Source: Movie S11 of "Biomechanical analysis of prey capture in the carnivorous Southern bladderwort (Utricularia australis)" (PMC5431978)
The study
The authors film single suction traps (bladders) of the aquatic plant Utricularia australis together with live planktonic crustaceans, Ceriodaphnia dubia, and analyse the movements of trap and animal. Traps on cut leaf fragments are glued to a hollow needle in a small water-filled cuvette.

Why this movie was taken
It is recording 11 of 14 made with different animals and traps. Single panel, greyscale transmitted-light view through a stereo microscope, no stain or label, no treatment. The trap is seen from the side with its entrance facing left; the trapdoor, which carries trigger hairs on its outer surface, lies in the entrance. Antennae and bristles are trap appendages near the entrance; the large cellular surface is the lateral trap wall. The dark round body in the upper entrance region inside the trap is an air bubble. The animal starts at lower left. Filmed at 10,000 frames per second (0.1 ms per frame; 160 frames, about 16 ms), played at 10 frames per second. No scale bar; the animal is 0.67 mm long and 0.36 mm in diameter, the entrance 0.53 mm high.

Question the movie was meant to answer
How do the trap, its contents and the animal move, if at all, when the animal is close to the entrance, and when?

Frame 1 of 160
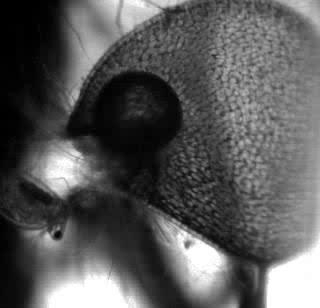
The bladder of Utricularia australis is a water-filled suction trap that stores elastic energy in its walls. In work on this genus, glands pump water out over hours, pulling the flexible side walls inward and leaving the interior below outside pressure, while a thin, outward-bulging door resting on a thickened threshold seals the entrance. Touching the trigger hairs is thought to disturb the door's curvature so that it buckles inward. The walls then spring out and water rushes in, carrying prey, before the door recloses, all within milliseconds. At 0.1 ms per frame, this recording can test whether the animal's approach triggers that sequence, and in what order door, walls and prey move.

For now the trap appears closed and at rest. The door region lies in shadow below the bubble, so its seal cannot be seen directly, and the broad light and dark bands across the lateral wall probably reflect inward curvature of a set trap, though one frame cannot prove it. The trapped air bubble is round; because gas expands when pressure falls and can be carried by flow, it may report internal changes. Ceriodaphnia is outside, its eye-bearing head beside the lower edge of the entrance, with no visible sign of capture yet.

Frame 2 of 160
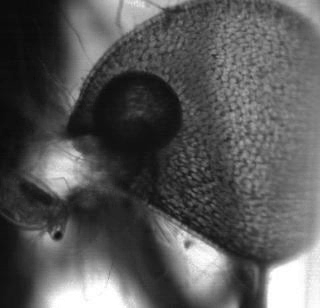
The trap stays shut and loaded over this 0.1 ms: the upper rim, the wall outline, the bubble's edge and the *Ceriodaphnia*'s head all hold their places, and the slight lightening of the shadows affects the whole picture, so it does not report wall movement or bubble expansion.

The door can be placed a little better than I first suggested. A convex grey surface just inside the upper rim is probably its outward-bulging upper part, and the fine hairs projecting from it into the water are probably the trigger hairs. Both keep their shape, which fits a door still bearing the pressure difference without buckling. The animal's body lies close beneath these hairs, but no hair is visibly bent by it. Being near the entrance has therefore not fired the trap so far, as expected if release needs mechanical disturbance of the hairs or door, though one interval is too short to test that.

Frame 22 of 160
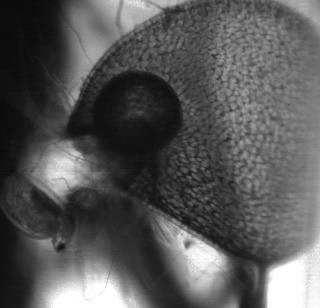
*Ceriodaphnia* is moving under its own power, or coasting from a swimming stroke, while the trap stays loaded. Over 2 ms the animal slides steadily, head leading, down along the outside of the lower entrance edge, and its body axis tips slightly steeper. The eye travels roughly a quarter of the body diameter, or about 0.1 mm, which implies a speed near 50 mm/s. Cladocerans swim by beating their second antennae, but I cannot resolve the beat here.

Suction is an unlikely cause, because the head moves away from the door rather than toward it, without the sharp acceleration expected from inflow. The door's convex upper part and its hairs keep their shape, the wall bands stay in place, and the bubble neither grows nor shifts, so neither buckling nor pressure release is visible. The animal may be brushing the threshold, though overlap in side view does not prove contact. Its passage close to the entrance has evidently not deflected the hairs enough to fire the trap.

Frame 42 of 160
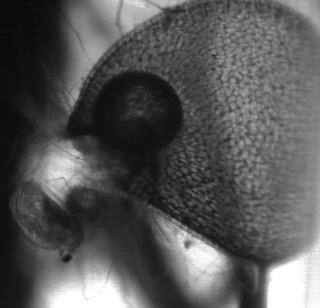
*Ceriodaphnia* glides on past the loaded trap and then beats an appendage into the entrance. Until about 3.6 ms the eye keeps moving head first and away from the door at 50 to 60 mm/s, while the rear of the carapace swings toward the trap and the body steepens. A thin, straight appendage, probably a second antenna, then appears between the carapace and the threshold, reaching across the lower entrance toward the door. Within about 0.4 ms the body's downward motion almost stops and the head turns toward the trap, with little change in speed. This is the reaction expected from a swimming stroke, or from an antenna pushing against the trap; inflow is an unlikely cause, since the trap has not opened.

The trap has released no visible energy. The wall bands, rim and upper bubble outline hold their places, and the door's bulging upper part remains convex. It is not wholly undisturbed, however: from about 3.5 ms the bubble's inner edge creeps inward by barely 0.006 mm, and the fine hairs in the entrance begin to stir in the last 0.2 ms. The antenna is therefore probably pressing on the door or its trigger hairs, a far more direct stimulus than the animal's passage.

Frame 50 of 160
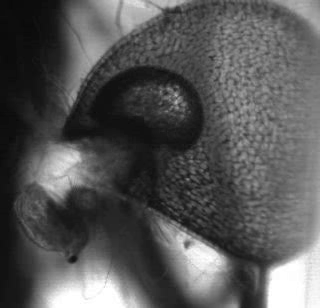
The trap has fired, and the animal's own limb is the probable trigger. In the first 0.2–0.3 ms the antenna-like appendage sweeps up across the entrance to the fine hairs below the upper rim, probably trigger hairs, and these bend. The door zone and the bubble change abruptly about 0.2 ms later. In other work a bent trigger hair is thought to act as a lever that deforms the door until it buckles [PMC4717191]. Contact and timing fit that here, although side view cannot show the force, and chance spontaneous firing at this very moment is unlikely.

The door has evidently lost its outward bulge and is buckling or swinging inward, since the convex surface under the upper rim gives way to a hazy zone reaching deeper into the entrance. The bubble widens sharply from about 0.4 ms before this frame, then is flattened from below and driven inward, its inner edge reaching roughly 0.6 m/s in the last 0.1 ms. The moving door probably pushes it, with inflow perhaps adding; a simple pressure change would resize it more evenly.

The wall bands and the rim only begin to shift after the first bubble movement. *Ceriodaphnia* still travels near its earlier speed, outside the trap, so suction has not clearly seized it.

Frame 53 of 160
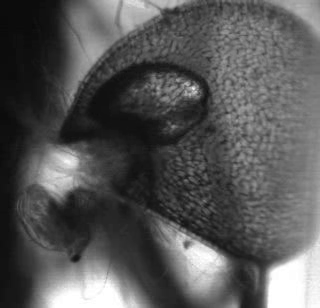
The trap is now releasing its stored energy while the entrance stays disturbed. The oblique folds in the side wall soften further and the upper rim shifts outward, as expected if the walls are springing out and changing the trap's shape. The hazy entrance zone reaches about as deep as before, so the door has probably already made most of its inward swing, although its edge cannot be traced.

The bubble's inner edge advances for another 0.2 ms, then draws back slightly, while its flattened underside reopens as an oblique lower lobe. One steady push would not produce this reversal. A brief blow from the door, followed by surface-tension rebound, could explain it; uneven inflow and rising internal pressure may also contribute.

*Ceriodaphnia* is still outside and drifts almost directly toward the trap, a heading it already took with its antennal stroke before firing. Only a slight rise and a small gain in speed, to about 70–80 mm/s, are new, so inflow is at most beginning to act on the body. The antenna and fine hairs in the entrance, which have little inertia, already bend inward.

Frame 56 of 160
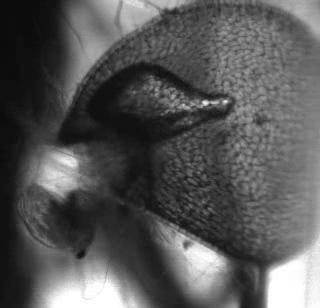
Water is now rushing through the entrance and deep into the trap. A dark speck beneath the bubble reports this most directly, travelling inward at about 1.7 m/s at first, then slowing to roughly 0.8 m/s by the end. In *U. inflata* the aspirated water reaches about 1.5 m/s [PMC4717191], so this is a normal strike. A jet that spreads and loses momentum inside the wider trap would slow in this way.

The same flow probably shears the bubble: its inner end narrows within 0.2 ms and is pulled into a blunt finger, while its outer part stays beneath the upper wall. Surface tension alone would round the bubble, so inflow now matters more than the rebound I stressed earlier.

The upper outline sinks slightly while the rim continues outward, which fits side walls springing apart toward and away from the viewer and shortening the profile.

Suction now grips *Ceriodaphnia*. Its eye moves toward the trap and starts to rise, reaching about 0.2 m/s, three to four times its earlier speed, yet far slower than the water inside. The animal's inertia and its place beside the threshold, off the main stream, probably explain the lag.

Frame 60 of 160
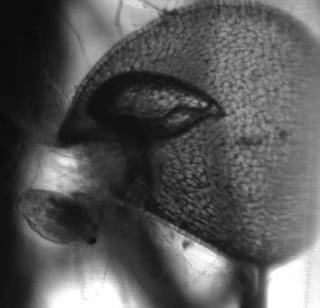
Inflow is now turning *Ceriodaphnia* toward the entrance. The eye moves inward and upward at about 0.3 to 0.4 m/s, several times the original gliding speed, while the rear of the carapace hardly moves or sinks slightly. The body therefore pivots from steep toward horizontal with its head leading. Suction weakens sharply with distance from an opening, so the nearer head probably feels a stronger pull than the rear; contact with the threshold could help the body pivot.

Water keeps penetrating the trap: the dark speck travels on at roughly 0.5 m/s and curves downward, suggesting that the jet is beginning to turn within the interior. A second, fainter streak follows more slowly.

The bubble's blunt finger holds for 0.1 ms, then sharpens and retracts as its upper surface sinks. Surface tension probably pulls it back as local shear weakens, and rising pressure may also be compressing the gas. The upper outline sinks only slightly further, so wall recoil continues slowly, and no door closure is visible.

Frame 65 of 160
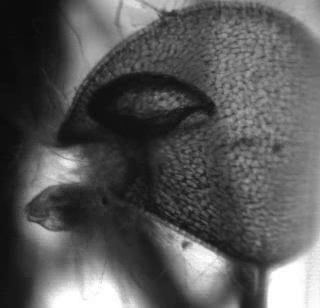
The trap is still drawing water in and has now swung *Ceriodaphnia*'s head up to the lower edge of the entrance. The eye speeds up to about 0.6 m/s, but its path turns from inward and upward to almost straight upward. The body pivots through roughly 30° to near horizontal, while its rear tip shifts only slightly inward. The carapace also appears to roll, because its side view gives way to a tapered rear end with a cleft between the two valves. Uneven flow around the off-centre body probably supplies this torque; contact with the threshold could contribute but cannot be shown.

Inside, the jet is turning into a recirculating flow: the dark speck sinks and then starts back toward the entrance at about 0.2–0.3 m/s. The bubble's inner end withdraws, pokes out again and hooks downward, as surface tension competes with this uneven flow.

The wall outline barely changes and the door shows no closure, so most of the visible recoil has probably already occurred, although flow continues.

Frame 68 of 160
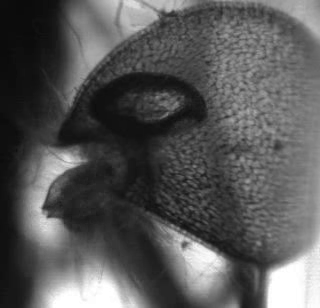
The inflow is now carrying *Ceriodaphnia*'s whole body, with the head entering between the rim and the threshold. The eye keeps rising at about 0.6–0.8 m/s, while the rear tip, almost fixed until now, is drawn inward and speeds up from roughly 0.1 to nearly 0.5 m/s. The body tips about 20° beyond horizontal, head up, and continues to roll as the cleft between the valves turns from view. The threshold may deflect the head upward, but uneven suction could do the same. With a diameter about two-thirds of the entrance height, the animal probably obstructs part of the stream.

The bubble loses its hook and its inner end draws back into a smoother oval, so surface tension is overcoming weakening local shear. A dark speck deep inside barely moves; if it is the one I followed, my steady recirculation reading was too strong, and the flow there has nearly stalled. The wall outline holds steady, and no door closure is visible.

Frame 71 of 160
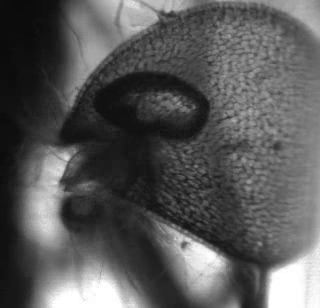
The inflow has now pulled most of *Ceriodaphnia* into the entrance. The rear tip moves inward and upward throughout, covering about 0.2 mm in 0.3 ms (roughly 0.7 m/s, faster than before). The eye rises inward for another 0.1 ms and then disappears into the shadow below the bubble, leaving mainly the tail end of the carapace outside. The rear has thus caught up with the head, and the body is moving mostly as a unit rather than pivoting around a slow tail. A bright gap opens between the carapace and the rounded threshold, so the threshold does not visibly hold the animal back, and water can probably pass beneath it.

The bubble's inner end swells downward and rounds off while its outer end shifts slightly inward. Surface tension probably smooths the inner end, with water displaced ahead of the animal perhaps pushing too. The deep speck stays fixed, so it may lie on the wall and is weak evidence for stalled flow. Door closure remains unseen.

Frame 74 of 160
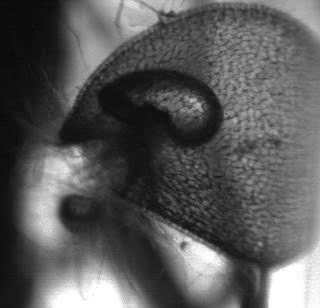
The inflow has now swept *Ceriodaphnia* through the entrance, about 2.8 ms after the bubble was first driven inward. The carapace's tail tip still lies between the rim and threshold 0.1 ms into this interval. It then accelerates from roughly 0.7 to 1.1 m/s and is lost in the shadow inside, leaving the opening bright and hazy. The trailing body probably speeds up because it has cleared the threshold and lies in the fastest part of the stream, so passage takes far less time than the animal's approach.

The bubble reports where the animal is probably going. Its underside caves in midway along over the last 0.2 ms, while its inner end bulges inward and down at about 0.3 m/s. The head, a door lifted by it, or water driven ahead could make this dent, so outside forcing again outweighs the surface-tension smoothing I stressed earlier.

The wall outline holds steady. The same hazy zone that followed firing reappears behind the passing body, so nothing shows that the door has begun to close.

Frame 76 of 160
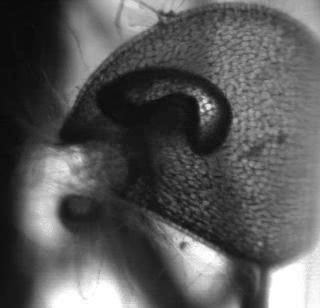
*Ceriodaphnia* is probably ploughing deeper into the trap on its own momentum and the remaining inflow, driving a cavity into the bubble. The dent's inner face advances inward and slightly upward at roughly 1 m/s, slowing a little in the second 0.1 ms. That is close to the speed at which the tail vanished, so the animal, or water pushed just ahead of it, now explains the dent better than a lifted door. The dark mass filling the dent is probably the carapace, though its outline is unclear.

The gas wraps around this mass as a thin arch with a drooping inner lobe, whose outer surface moves at only about 0.4 m/s. Surface tension, which would round the bubble, is being overpowered.

Deeper inside, a dark speck creeps inward and a neighbouring patch stretches into an oblique streak. Some of this material is therefore probably waterborne, which weakens my suggestion that it sits on the wall. As the animal clears the entrance, a smooth-edged grey zone stands clear again in the place and with the outline it had once the door had given way. The door is therefore probably still open or bent inward, and the wall outline stays steady.

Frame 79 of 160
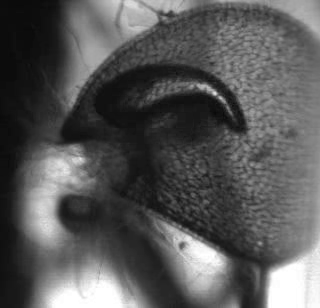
*Ceriodaphnia*, now well inside the trap, is probably still coasting inward and pressing the bubble into a thin cap over its body. The dent's inner face keeps advancing at nearly 1 m/s, while the gas beyond it moves at only about 0.25 m/s, rising to 0.5 m/s, so the inner lobe is squeezed progressively thinner. The lobe's lower end holds for 0.1 ms, then draws upward, fastest in the last step at roughly 1 m/s. Surface tension favours retraction, but alone would blunt the end; its sharpening to a point suggests that the animal and water displaced around it still dominate. Gas probably also spreads toward or away from the viewer.

A dark rounded mass emerges beneath the gas, strengthening its identification as the carapace. Deeper specks drift inward at about 0.2–0.3 m/s, so interior water is still moving and my stalled-flow reading was premature. The grey zone in the entrance keeps the form it took when the door gave way, and water is still moving inside, so the door has probably not yet closed. The wall outline barely moves.

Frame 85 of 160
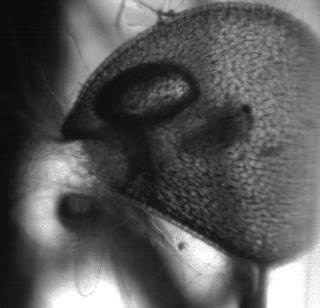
*Ceriodaphnia* is now confirmed well inside the trap, still head first and moving deeper, but losing speed. Its dark eye emerges from beneath the bubble at the leading end of the dark mass, which settles that this mass is the animal. The eye advances inward at about 0.4 m/s, less than half the earlier speed of the dent. Drag in the wider interior and fading inflow probably brake the body, though active swimming cannot be excluded on this evidence.

As the animal moves out from under it, the bubble recovers. Its pointed lobe jerks upward, blunts within 0.2 ms, then retracts toward the entrance at nearly 1 m/s while the gas thickens into a smooth oval. That speed is about what surface tension would give a gas lobe roughly 0.1 mm thick in water, so it now prevails over the animal's push.

The front of the bladder begins to tip upward: rim, threshold and lower wall rise together by about 0.01–0.02 mm. The rounded grey zone in the entrance still looks as it did during inflow, so the prey is inside before any sign of door closure.

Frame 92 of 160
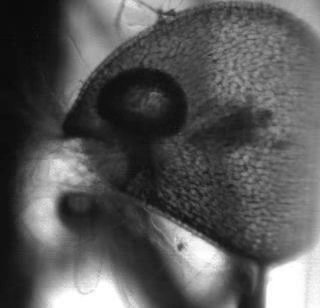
*Ceriodaphnia* is now losing most of its capture speed inside the trap. The eye moves inward and slightly downward at 0.4–0.5 m/s for the first 0.3 ms, drops to about 0.1 m/s within the next 0.2 ms, and ends near 0.05 m/s. Drag in water no longer being driven strongly inward is probably the main brake, but so abrupt a stop also fits contact with the wall or with trap contents, which cannot be shown. Part of the slowing may only be apparent, since the eye also blurs, as it would if the body were turning or moving toward or away from the viewer. A roll is likely: the carapace narrows to an oblique wedge, and the head stands out beyond a notch behind it.

With the animal clear of it, the gas is rounding up. The bubble's inner end draws back by about 0.12 mm while its underside bulges downward, so surface tension continues to restore the shape.

The front of the bladder keeps tipping upward, rim and threshold together by about 0.02–0.03 mm, probably as the flexible mount answers the strike. The grey zone of the opened entrance stays in place, though its outer border is turning oblique; closure is not yet evident.

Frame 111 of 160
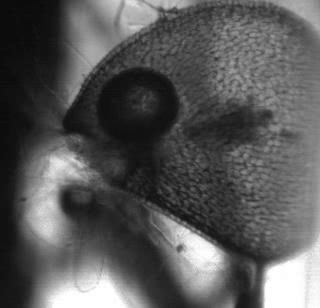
*Ceriodaphnia* has essentially come to rest inside the trap. The eye creeps inward by no more than a few hundredths of a millimetre during the first 1 ms, then holds, while the rear of the dark body lifts slightly, so some rotation persists. A dark speck deeper inside rises at only about 0.05 m/s, which suggests residual circulation rather than strong inflow.

The door is probably starting to close. From about 0.4 ms into the interval a grey patch spreads outward beneath the upper rim and narrows the bright opening, as an upper door recovering its outward curvature would do. The deep grey zone, in place since the door gave way, holds until about 10.6 ms and begins to fade only at the end, so the lower door probably follows later. In *U. vulgaris* the door likewise starts back after the prey has entered and needs several milliseconds in all [PMC4717191].

The bubble's inner end retracts, rebounds slightly midway and draws back again as its underside lowers, leaving it nearly round. This fits a damped shape oscillation driven by surface tension.

The rim, threshold and lower wall rise together by another 0.04 mm or so, reaching the top of the tipping movement. This is motion of the whole front, not resetting by water removal.

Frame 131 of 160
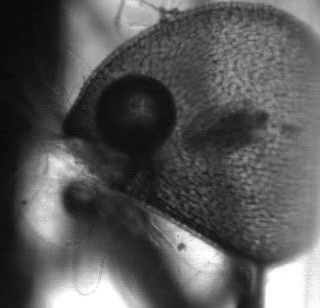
The trap is probably completing its door closure. In the first 0.3–0.4 ms the deep grey zone, present in the entrance ever since firing, darkens to about its level before the strike, while the grey patch under the rim stays outside. At the same moment the bubble's inner edge draws back by about 0.07 mm and the gas becomes round and lower. A door springing back to its outward curve, and so no longer pressing the bubble from below, explains all of this; it comes about 6.8 ms after the bubble was first driven inward. A watertight seal cannot be seen.

*Ceriodaphnia* slips back toward the entrance by about 0.04 mm during the first 0.7 ms, then its eye stays nearly still. The dark body looks broader, and a faint arched carapace outline appears above it, so the animal is probably still rolling. The slip coincides with the door's return, which may push water; residual circulation or active movement remain possible, but nothing like a swimming beat is visible.

The bubble then sinks about 0.05 mm without clearly changing size. The rim also starts back down, by roughly 0.03 mm, as the bladder's front reverses its upward tipping, so trap motion carries part of this descent and leftover flow probably the rest.

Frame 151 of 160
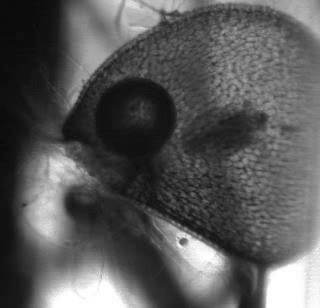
The capture is over, and what still moves is mainly the trap itself. The upper rim, lower lip and bubble all sink slowly by about 0.03 mm in 2 ms, while the back of the trap near its stalk shifts much less. The front of the bladder is rocking back down after its upward tipping, so the strike has probably set the trap swinging on its flexible mount, with one slow swing lasting several milliseconds.

Because the entrance and the bubble now sink together, trap motion accounts for most of the bubble's descent. The bubble stays round and its size does not clearly change, so neither shape oscillation nor a pressure change is evident.

*Ceriodaphnia*'s eye and body outline barely move, and no swimming beat is visible. Outside, a particle below the trap drifts a little toward the wall, showing that the surrounding water is not quite still. The entrance keeps its form, consistent with a reclosed door, but its seal remains unseen. The wall bands show no resetting, as expected for a process that takes far longer than milliseconds.

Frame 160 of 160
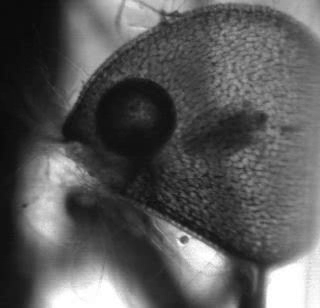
The trap has reached a mechanical standstill with its prey inside. Over the last 0.9 ms the rim, lower lip, wall outline and bubble nearly hold their places, so the rocking of the bladder's front has stopped or become too slow to resolve. *Ceriodaphnia*'s eye and body also stay put, with no visible swimming beat; a few quiet milliseconds cannot tell whether it is stunned or simply between strokes. Outside, the particle below the trap still creeps toward the wall at roughly 20 mm/s, so the water disturbed by the strike is probably still settling. The broad light and dark wall bands look much as they did in the set trap, so the side walls may still be partly indented; in other work the door recloses before the trap has fully inflated [PMC4717191].

The record answers the order of events: the animal glided past, its antenna-like limb swept into the entrance and bent the fine hairs, the door gave way and struck the bubble, wall recoil became visible, and suction then swept the animal in within about 3 ms. The door probably returned some 6 to 7 ms after firing, well after the prey was inside, though its seal remains unseen. Resetting would require water to be pumped out, which in other work takes far longer than this recording.

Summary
The set bladder holds elastic energy in its indented walls, behind a bulging door that keeps water out. Until about 3.6 ms the trap stayed shut while *Ceriodaphnia* glided past the lower entrance edge at roughly 50 mm/s. A thin limb, probably its second antenna, then swept up across the entrance, the animal's path turned toward the trap, and fine hairs in the entrance bent by 4.2–4.3 ms. At about 4.5 ms the bubble was driven inward; by 4.9 ms the door's bulge had given way and wall recoil was becoming visible. By 5.5 ms water was streaming in at 1 to 1.7 m/s. The animal followed with a lag: it pivoted head toward the entrance (5.5–6.7 ms), then was carried through as a unit, its tail disappearing at about 1.1 m/s by 7.3 ms. Inside, it indented the bubble, slowed from nearly 1 to 0.1 m/s by 9 ms, and was almost still by 11 ms. The entrance kept its opened form until about 10.6 ms; the door then probably sprang back by about 11.4 ms, as the bubble became round. The bladder's front tipped up by about 0.09 mm and back before nearly all motion ceased.

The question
The movie answers most of it. The order is: passive glide (frames 1–36), antennal stroke (37–47), hair bending (from 42–43), bubble displacement and door failure (45–50), wall recoil and inflow (48–56), rotation and entry of the animal (56–74), braking inside (76–92), probable door reclosure (from about 96, completed near 115) and settling (to 160). Suction, not swimming, best explains the capture, because speed rises about twentyfold only after firing. A limb touching the trigger hairs is the probable cause: contact precedes the door's abrupt change by only 0.2–0.3 ms. Side view cannot prove the force, and the watertight seal is never seen.

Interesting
The trap seems to have been fired by a swimming limb, not by the body, which had passed close for 3.6 ms without effect. Smaller second antennae have been proposed to lower the risk of touching the hairs [PMC13524955]. Confidence is fairly high for contact, moderate for cause; a front view with a second camera would test it.

The bubble is round at both ends of the movie, but about 9–12% narrower afterwards. A free sphere would then have lost about a quarter or more of its volume, implying an underpressure near 25–30 kPa, well above the roughly 16 kPa given for set traps [PMC3103537]. More probably the concave side walls squeezed the bubble flat before firing, so it cannot serve as a simple pressure gauge. A simultaneous top view would tell.

The animal made no visible swimming beat after accelerations and braking averaging tens of *g*. It might be stunned, confined or between strokes; confidence is low after so few milliseconds. Filming for seconds, with comparable jolts outside traps, would tell.

